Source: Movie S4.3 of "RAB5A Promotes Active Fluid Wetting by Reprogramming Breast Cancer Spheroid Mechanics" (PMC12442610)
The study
The authors place spheroids of human MCF10.DCIS.com breast carcinoma cells on matrix-coated surfaces, film them as they spread from a 3D aggregate towards a 2D sheet ("wetting"), and test what doxycycline-induced expression of the endosomal protein RAB5A does to their mechanics.

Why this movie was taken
It is part of the traction force measurements. Spheroids spread on fibronectin-coated soft PDMS (15 kPa) carrying fluorescent beads on its surface; bead displacements relative to a relaxed, cell-free reference give the stress on the substrate. The frames are computed heatmaps, not pictures of cells. Left: EV, empty-vector control. Right: RAB5A-expressing. Colour is the out-of-plane stress t_z, from -80 to +80 Pa: red (positive) is upward pulling, blue (negative) is downward pushing, white is near zero; the area outside the mapped region is also white. Axes in µm, field about 320 µm wide. Printed clock 0 to 360 min, one map every 10 min; how long after seeding 0 min falls is not stated.

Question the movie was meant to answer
Where under the spheroid are upward and downward stresses exerted, how do they change over time, and do they differ between control and RAB5A-expressing spheroids?

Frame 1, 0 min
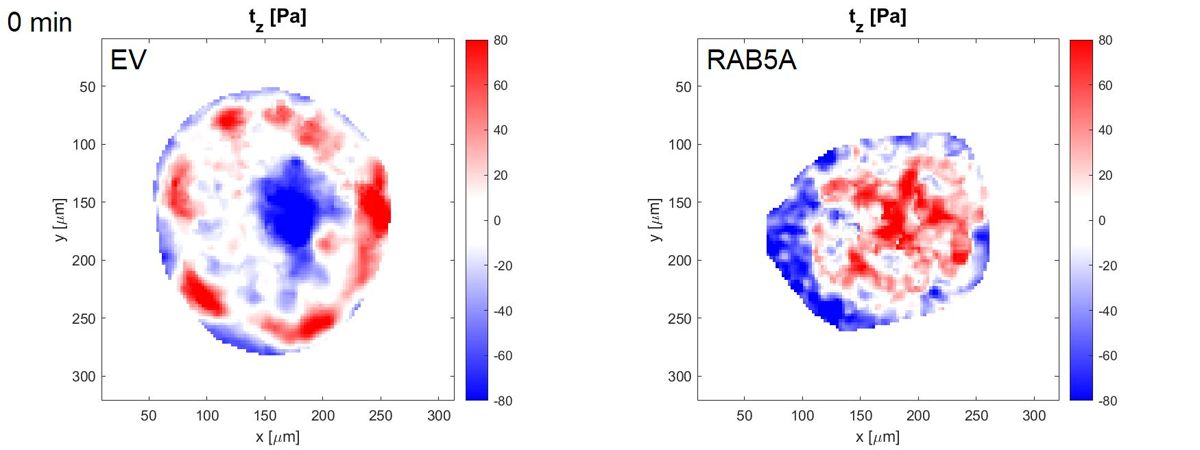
A carcinoma spheroid wets a surface when its cells' integrin grip on fibronectin, and the crawling this allows, outweighs the cadherin cohesion and cortical actomyosin tension that keep it round. In a droplet-like aggregate, surface tension should lift the soft substrate near the contact edge while internal pressure presses down beneath the middle. RAB5A drives early endosome formation; in other epithelial work, raising it increases EGFR internalisation and WAVE2-dependent lamellipodia, and sets jammed monolayers moving (PMC10156599). The experiment asks whether it also changes this vertical force balance.

The control already looks broadly droplet-like: it pulls upward in discrete patches just inside its margin, probably where groups of edge cells are strongly anchored, and pushes down in a compact central zone reaching the -80 Pa limit. A thin, weaker downward rim lies outside the pulling ring, perhaps from flat protrusions or the rotation of edge adhesions.

The RAB5A spheroid, on a smaller mapped area, shows nearly the reverse: patchy upward pulling across its interior and downward pushing at its periphery, strongest along one flank. That asymmetry could reflect uneven attachment or spreading, but substrate tilt or an unevenly shaped reference could contribute. A uniform offset is unlikely, because upward and downward stress nearly cancel across each map. With one spheroid each and unknown time since seeding, this difference cannot yet be assigned to RAB5A.

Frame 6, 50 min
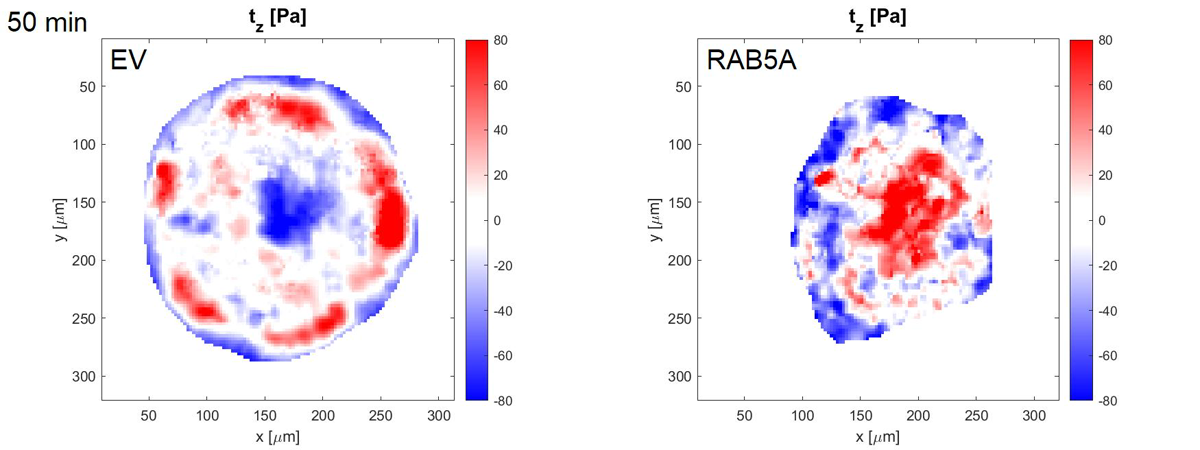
The control keeps spreading as a nearly round, cohesive aggregate: its footprint widens by about a quarter and its upward-pulling ring moves out with the margin. Several ring patches stay in the same sectors for the whole 50 min, suggesting durable groups of anchored cells rather than single, turning-over adhesions. The central downward zone gradually shrinks and weakens, as expected if flattening lowers internal pressure. Meanwhile the outer downward rim becomes broader and more continuous, probably under advancing thin protrusions.

The RAB5A spheroid remodels unevenly. Its pointed flank retracts about 20 µm within 10 min, then lobes extend on two opposite sides by 20 min. In other cells Rab5 promotes Rac1 activation and adhesion turnover (PMC5045416), a possible cause here. Downward stress appears under the new lobes, so substrate tilt alone is a less likely explanation for the peripheral pushing. In the companion lateral-stress maps the strongly pressing edge carries almost no lateral pull at 20 min, so these lobes have probably not yet built strong contractile grip. Upward pulling gathers from scattered patches into a stronger central mass, perhaps through contractile cells pulling together. The reversed pattern therefore persists, but still in one spheroid.

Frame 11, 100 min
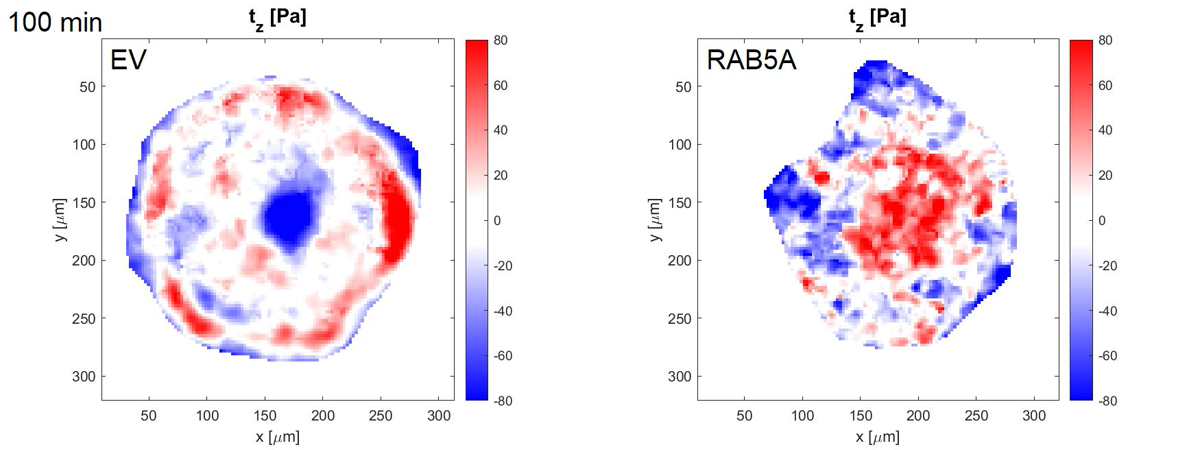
The control's spreading slows, but its droplet-like force balance sharpens. The weakening of central pressing seen up to 50 min does not continue: from 60 min the cells again hold a compact core at the scale limit, although the whole pressing zone stays about 40% smaller than at the start. A remaining thick cap of cells, squeezed by peripheral tension, could do this, so flattening has not evidently relieved the pressure. The strongest edge patch persists and joins neighbouring pulling patches in a long arc, while the opposite flank and one end weaken. Edge cells thus appear to redistribute load between anchored groups.

The RAB5A spheroid expands further by extending and withdrawing lobes. One lobe advances about 40 µm by 90 min, then retreats about 10 µm; the lobe opposite it draws in one side by about 10 µm and loses most of its downward stress between 80 and 90 min, while a flank pushes out to a point by 100 min. Downward stress accompanies these extensions, strengthening its link to protrusive edges. Central pulling persists but becomes broader and patchier, perhaps as contractile load spreads among more cells. The pattern remains reversed.

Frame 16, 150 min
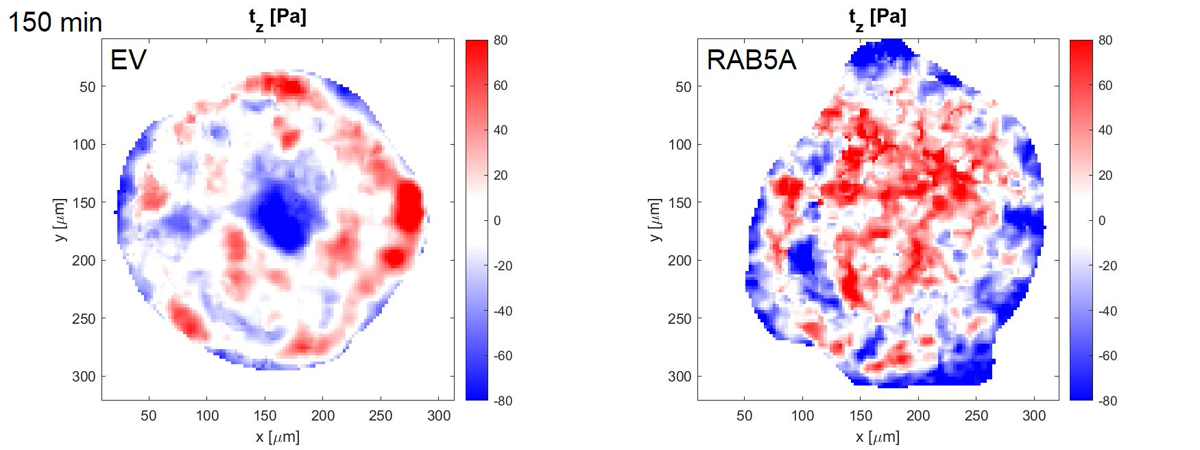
The RAB5A spheroid now wets faster than the control: its footprint widens by roughly 40-50 µm along both axes and matches or exceeds the control's. Its cells still advance in bouts, with one lobe extending by 120 min, withdrawing by 130 and extending again, while a broad new lobe appears opposite only at 150 min, cut off by the map limit, so its stress is less certain. Upward pulling spreads from a compact mass into a patchy interior network, probably as more cells anchor and contract against the substrate. One downward patch stays in place for 40 min while the margin advances beyond it, so pushing is not confined to protrusive edges as I implied; a thicker cell cluster could cause it.

The control creeps outward only slightly. Its central core persists, gaining a weaker halo, and edge cells concentrate pulling into fewer durable foci as the outer downward rim thins on the strongest-pulling flank. New weak interior pulling patches suggest anchorage is also developing behind the edge.

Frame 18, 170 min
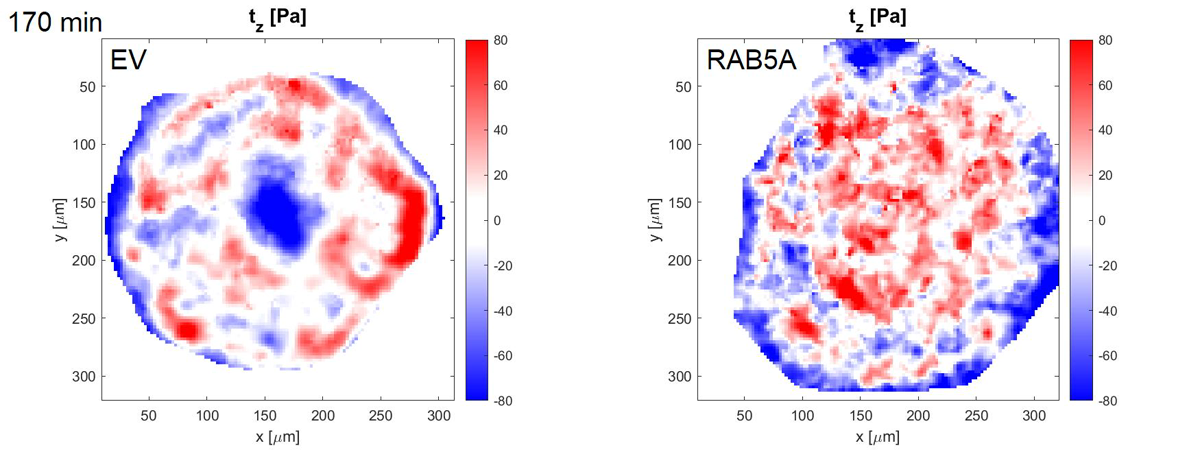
The control has resumed uneven spreading while keeping its droplet-like balance. Between 160 and 170 min it advances roughly 10-15 µm on its strongest-pulling flank, after the opposite margin has begun creeping outward. Along that flank two pulling foci merge into one arc, and a downward rim returns just beyond it. Anchored edge cells may thus share load while newly extended protrusions press ahead of them. The central core persists, so this advance does not require its pressure to dissipate.

The RAB5A spheroid rounds out as cells fill the recesses between its lobes. One flank retracts locally by 160 min, then readvances past its former position by 170; the opposite flank reaches the map limit, making its true extent and edge stress uncertain. Interior pulling breaks into weaker patches around a few persistent foci, perhaps as cells rearrange and redistribute contractile load. The durable downward patch behind the margin fades and spreads, consistent with a thick cluster flattening, although cell height is not measured. The reversed pattern remains.

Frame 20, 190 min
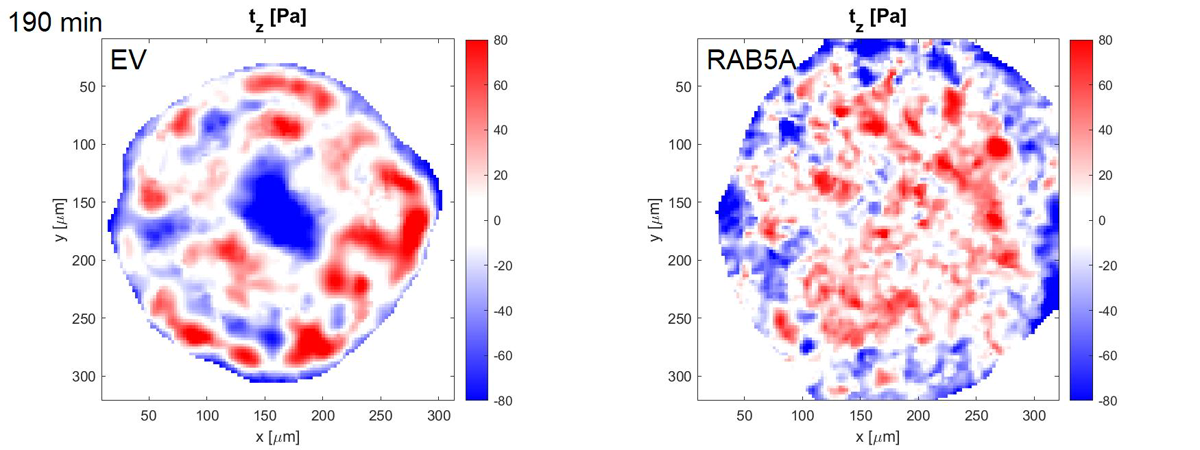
The control strengthens both sides of its droplet-like balance together. The central pressing core enlarges by about a third, mostly between 180 and 190 min, while edge cells on the margin that had been weak build several strong pulling foci. Vertical forces on a slowly moving aggregate must nearly cancel, so greater edge tension probably squeezes the central cells harder onto the substrate. Spreading is modest, about 10 µm at two opposite margins and complete by 180 min. The long pulling arc becomes less even and branches inward, and pulling patches strengthen around the core, suggesting that anchored cells behind the edge now carry more load.

The RAB5A spheroid loses much of its interior pulling: the mean stress more than 80 µm inside the margin falls from about 22 to 12 Pa by 180 min and stays there, leaving scattered foci that shift, consistent with cells exchanging anchorage or position as they spread thinner. Its margin keeps redistributing. One corner withdraws roughly 20 µm by 180 min, while the adjacent flank pushes out about 15 µm by 190, with strong downward stress beneath its tip, as under earlier lobes. No central pressing core appears. Two or more edges now meet the map limit, so total spreading is underestimated.

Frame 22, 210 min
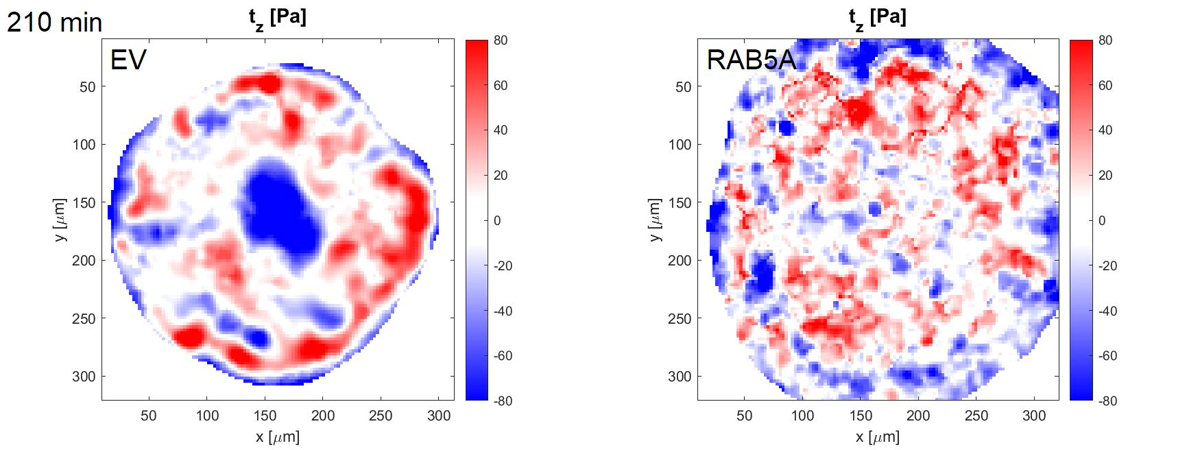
The RAB5A spheroid begins to move its pulling outward. By 210 min its middle is mostly near zero with scattered weak downward patches, while upward pulling gathers in a broken band nearer the margin, strongest at one end. On the flank that creeps out about 5-10 µm, the broad downward zone narrows to a rim, with small pulling foci appearing just behind it. Cells behind the advancing edge have probably anchored and begun contracting, as the control's edge cells do. "Reversed" therefore now fits less well, although no strong central pressing core forms. A separate downward patch behind this flank compacts and strengthens, perhaps a thicker cluster.

The control holds its footprint nearly constant, and its central core enlarges only slightly. Its strongest flank evens out into a longer marginal arc, while the inward branch fades within 10 min. Pulling patches nearer the core outlast that branch, so cells behind the edge probably still carry load, but in shifting places. Pulling at one end dips at 200 min and recovers by 210, so edge tension fluctuates without evident loss of central pressure.

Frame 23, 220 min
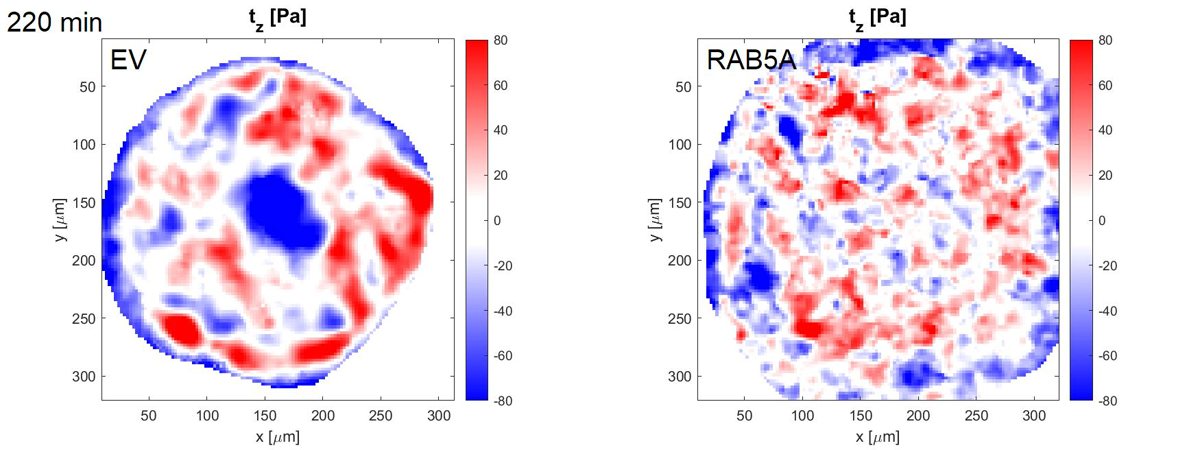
The RAB5A spheroid keeps its pulling displaced outward. Its middle still averages near zero: weak speckle there resolves into a few discrete upward foci among weak downward patches, while the stronger foci stay in a broken band roughly 25-80 µm inside the margin. Its cells probably contract and release as small, independent groups, without a complete ring or a core. Behind the flank that creeps out about 5 µm, a pulling strip becomes more continuous inside the downward rim, supporting anchorage behind the advancing edge. The compact downward patch there persists, and a second enlarges nearby, perhaps as thicker clusters.

The control shifts slightly sideways: its weakly pulling flank advances at least 5-10 µm over a thicker downward rim and reaches the map limit, while the strong-pulling flank withdraws about 5 µm as its outer rim nearly disappears. Contractile anchored cells there may outpull local protrusion. An inward pulling branch returns on this flank as pulling around the core strengthens, suggesting that loading behind the edge varies but persists. The central core shrinks slightly but stays at the scale limit.

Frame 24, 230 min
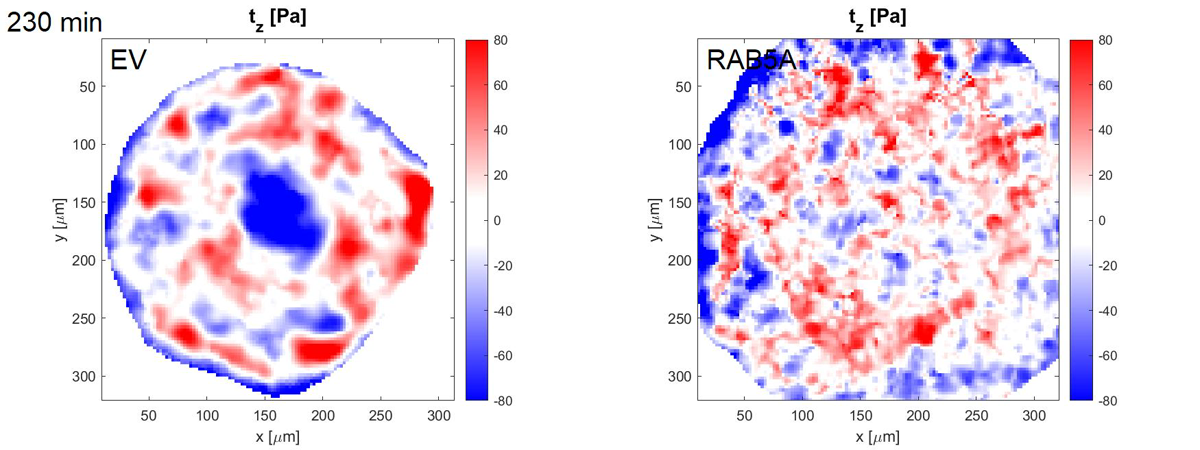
The RAB5A spheroid makes its clearest recent advance on the flank where anchorage was building. Cells at one corner of that flank push the margin out about 15-20 µm in 10 min, reaching the map limit, and press down at the scale limit along a broad new rim. Fresh protrusions followed by contractile adhesions would explain this: beside it, the pulling strip strengthens and shifts outward about 5 µm. The two compact downward patches behind the flank shrink or break up, consistent with thick clusters flattening into the advancing sheet. Interior pulling remains patchy, but one band at another end becomes more continuous.

The control keeps its central core almost unchanged while edge cells redistribute tension. The long arc on its strong flank breaks into one intense focus and weaker patches, while small foci strengthen on the opposite side. One end advances about 8 µm over a thicker downward rim as the other withdraws about 5 µm, so it shifts more than it spreads.

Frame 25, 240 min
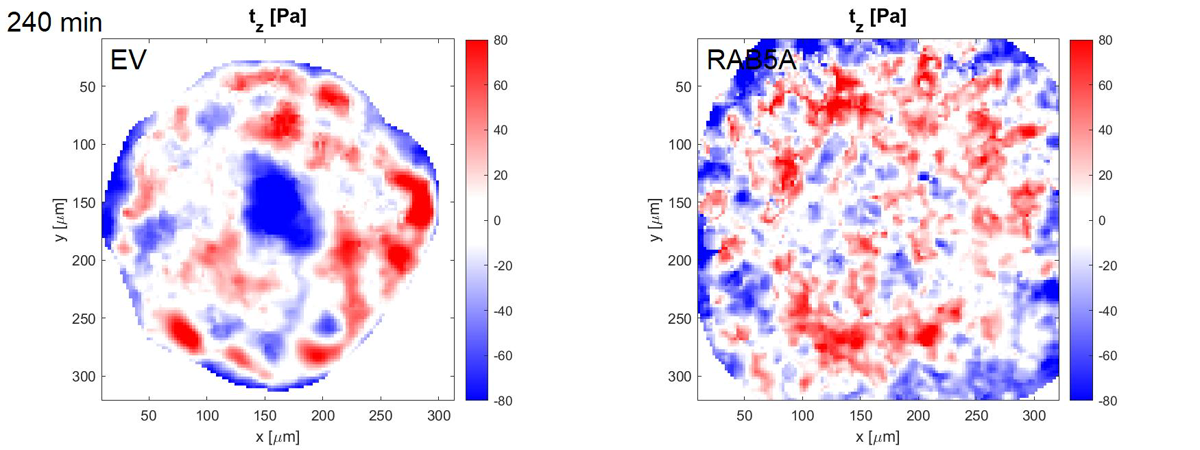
The RAB5A spheroid appears to consolidate its corner advance. The margin creeps out roughly another 10 µm, while the broad downward rim there thins and breaks up. Behind it, scattered pulling joins into a stronger band, and a new focus intensifies about 60-70 µm inside the neighbouring flank, consistent with cells gripping and contracting behind fresh protrusions. The adjoining pulling strip fragments, however, so it was less durable than I implied. The compact downward patch beside it spreads out, and pushing broadens at the opposite corner. With the middle still holding mostly weak, mixed stresses, pulling keeps the loose, broken ring it has had since 210 min, although the individual foci change and one flank pulls little.

The control keeps its central core at the scale limit. Its strong-pulling flank now advances about 5-10 µm, with a partial downward rim returning, while one margin obliquely opposite withdraws about 10 µm. This reverses part of the earlier sideways shift, so edge cells probably trade tension and protrusion locally without disturbing the central load.

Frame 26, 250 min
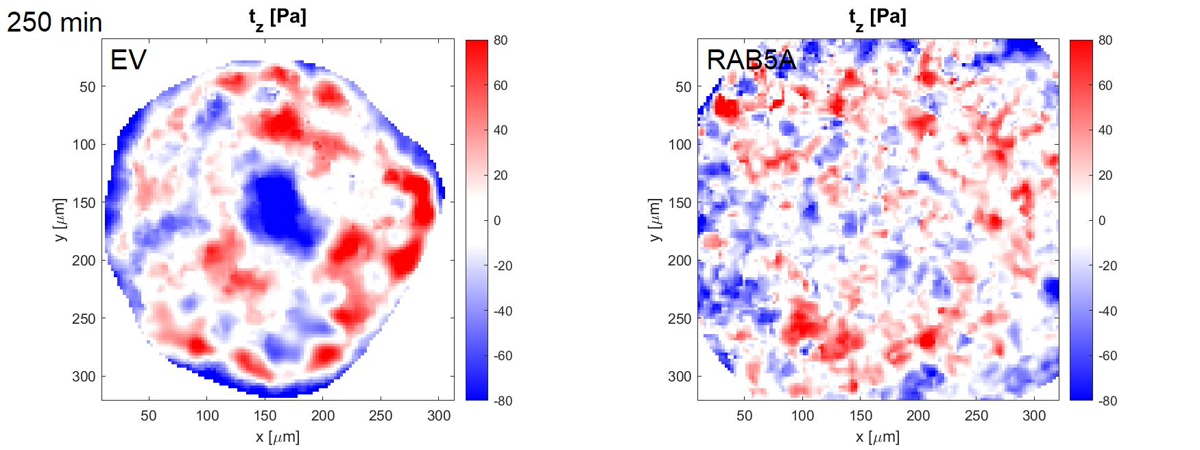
The RAB5A spheroid keeps advancing at the corner where it was spreading, but the pulling bands I called consolidated break up. There the margin moves out another 10-15 µm, the downward rim thins to a strip, and a new intense pulling focus appears close behind it, consistent with fresh protrusions maturing into contractile anchorage. The large focus and band farther inside weaken or rearrange into patches, as does the long band at the opposite end. Pressing along the adjoining flank also weakens and spreads inward. Its cells probably trade anchorage rapidly as the sheet expands; still no central core forms. Most of its margin is beyond the map, so the true edge stresses are largely unseen.

The control advances roughly 5-10 µm along its weakly pulling side and one end, over a thicker, more continuous downward rim. On the strong flank two foci join into an arc, while a focus on the advancing side fades. The core shrinks at one end but stays at the scale limit, so spreading has still not dissipated its load.

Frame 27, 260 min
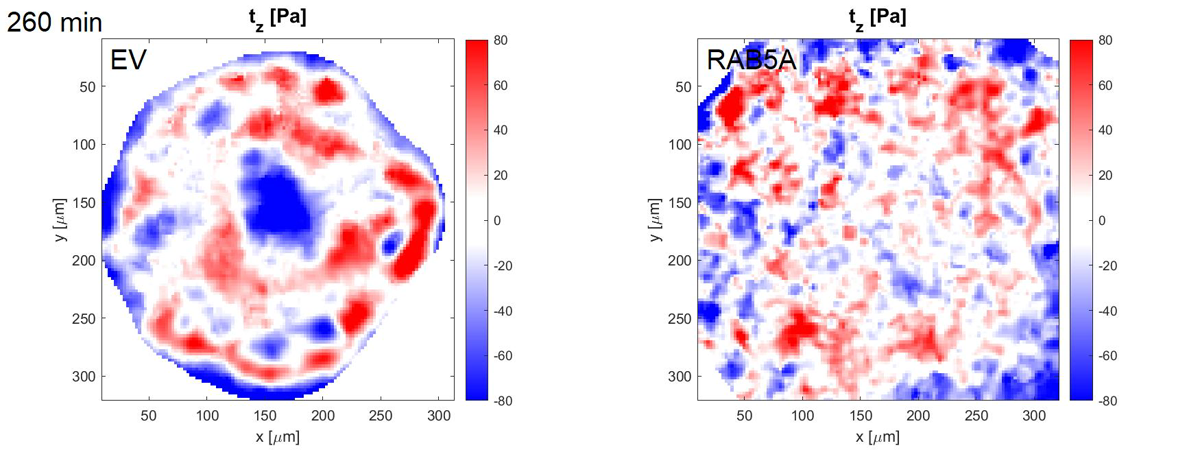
The RAB5A spheroid strengthens its peripheral pulling again after the dip at 250 min. Foci strengthen and merge along three sides, roughly 20-70 µm inside the mapped limits, including the one behind the advanced corner, which enlarges. Two foci at one end persist, so some anchored groups outlast the rapid turnover I emphasised at 250 min. Pressing intensifies at the opposite corner and adjoining edge, while the broad pressing zone on the older flank breaks up. The middle stays weak and mixed, with no core. Its cells probably build contractile anchorage behind protrusions now mostly outside the map: the loose ring has been recognisable since 210 min, even as its parts come and go.

The control advances about 5-8 µm at one end, and its core extends slightly that way, still at the scale limit. Edge cells join strong-flank foci into a crescent and pull more continuously around the opposite end. Small downward patches appear or strengthen just inside these arcs, perhaps as tensed edge groups rotate and press down at their inner side.

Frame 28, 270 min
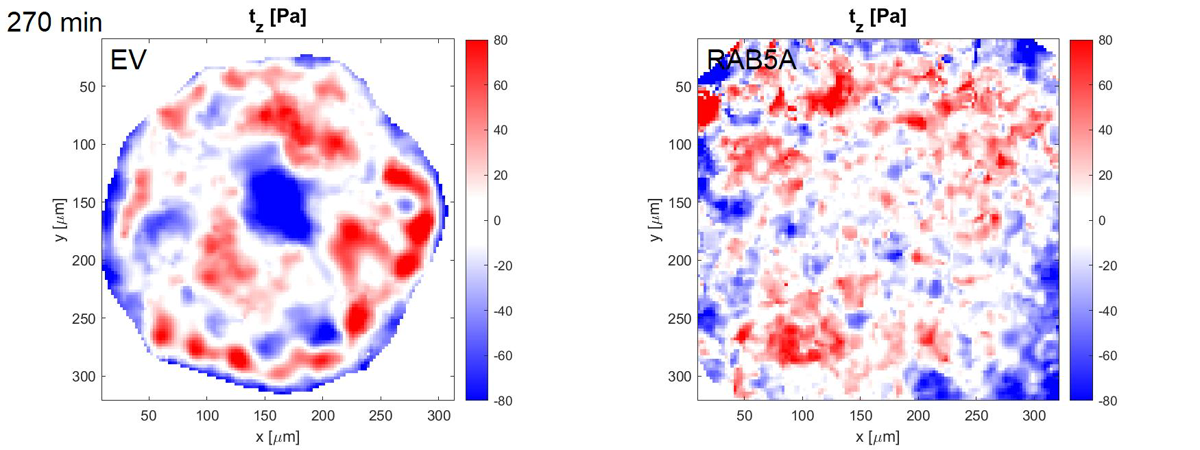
The RAB5A spheroid keeps advancing at its leading corner, where its strongest pulling moves with the edge. The margin there advances another 10-20 µm, and the intense focus behind it appears about 20 µm farther out, now cut off by the map limit, probably because cells build new anchorage ahead and release the old. Its exact stress is uncertain because the map is speckled here. A neighbouring focus lengthens and pulling gathers into a stronger mass at the opposite end, while foci along the adjoining flank blur into a broader, weaker patch. Pressing expands along the opposite corner and side. The loose ring survives another 10 min around a mixed middle, still without a core.

The control keeps a compact core at the scale limit while one end withdraws about 5-8 µm and its thick downward rim thins. The strong-flank crescent breaks up and the downward patch inside it nearly vanishes, but another strengthens beside a fragmenting arc, so my edge-rotation idea gains only mixed support.

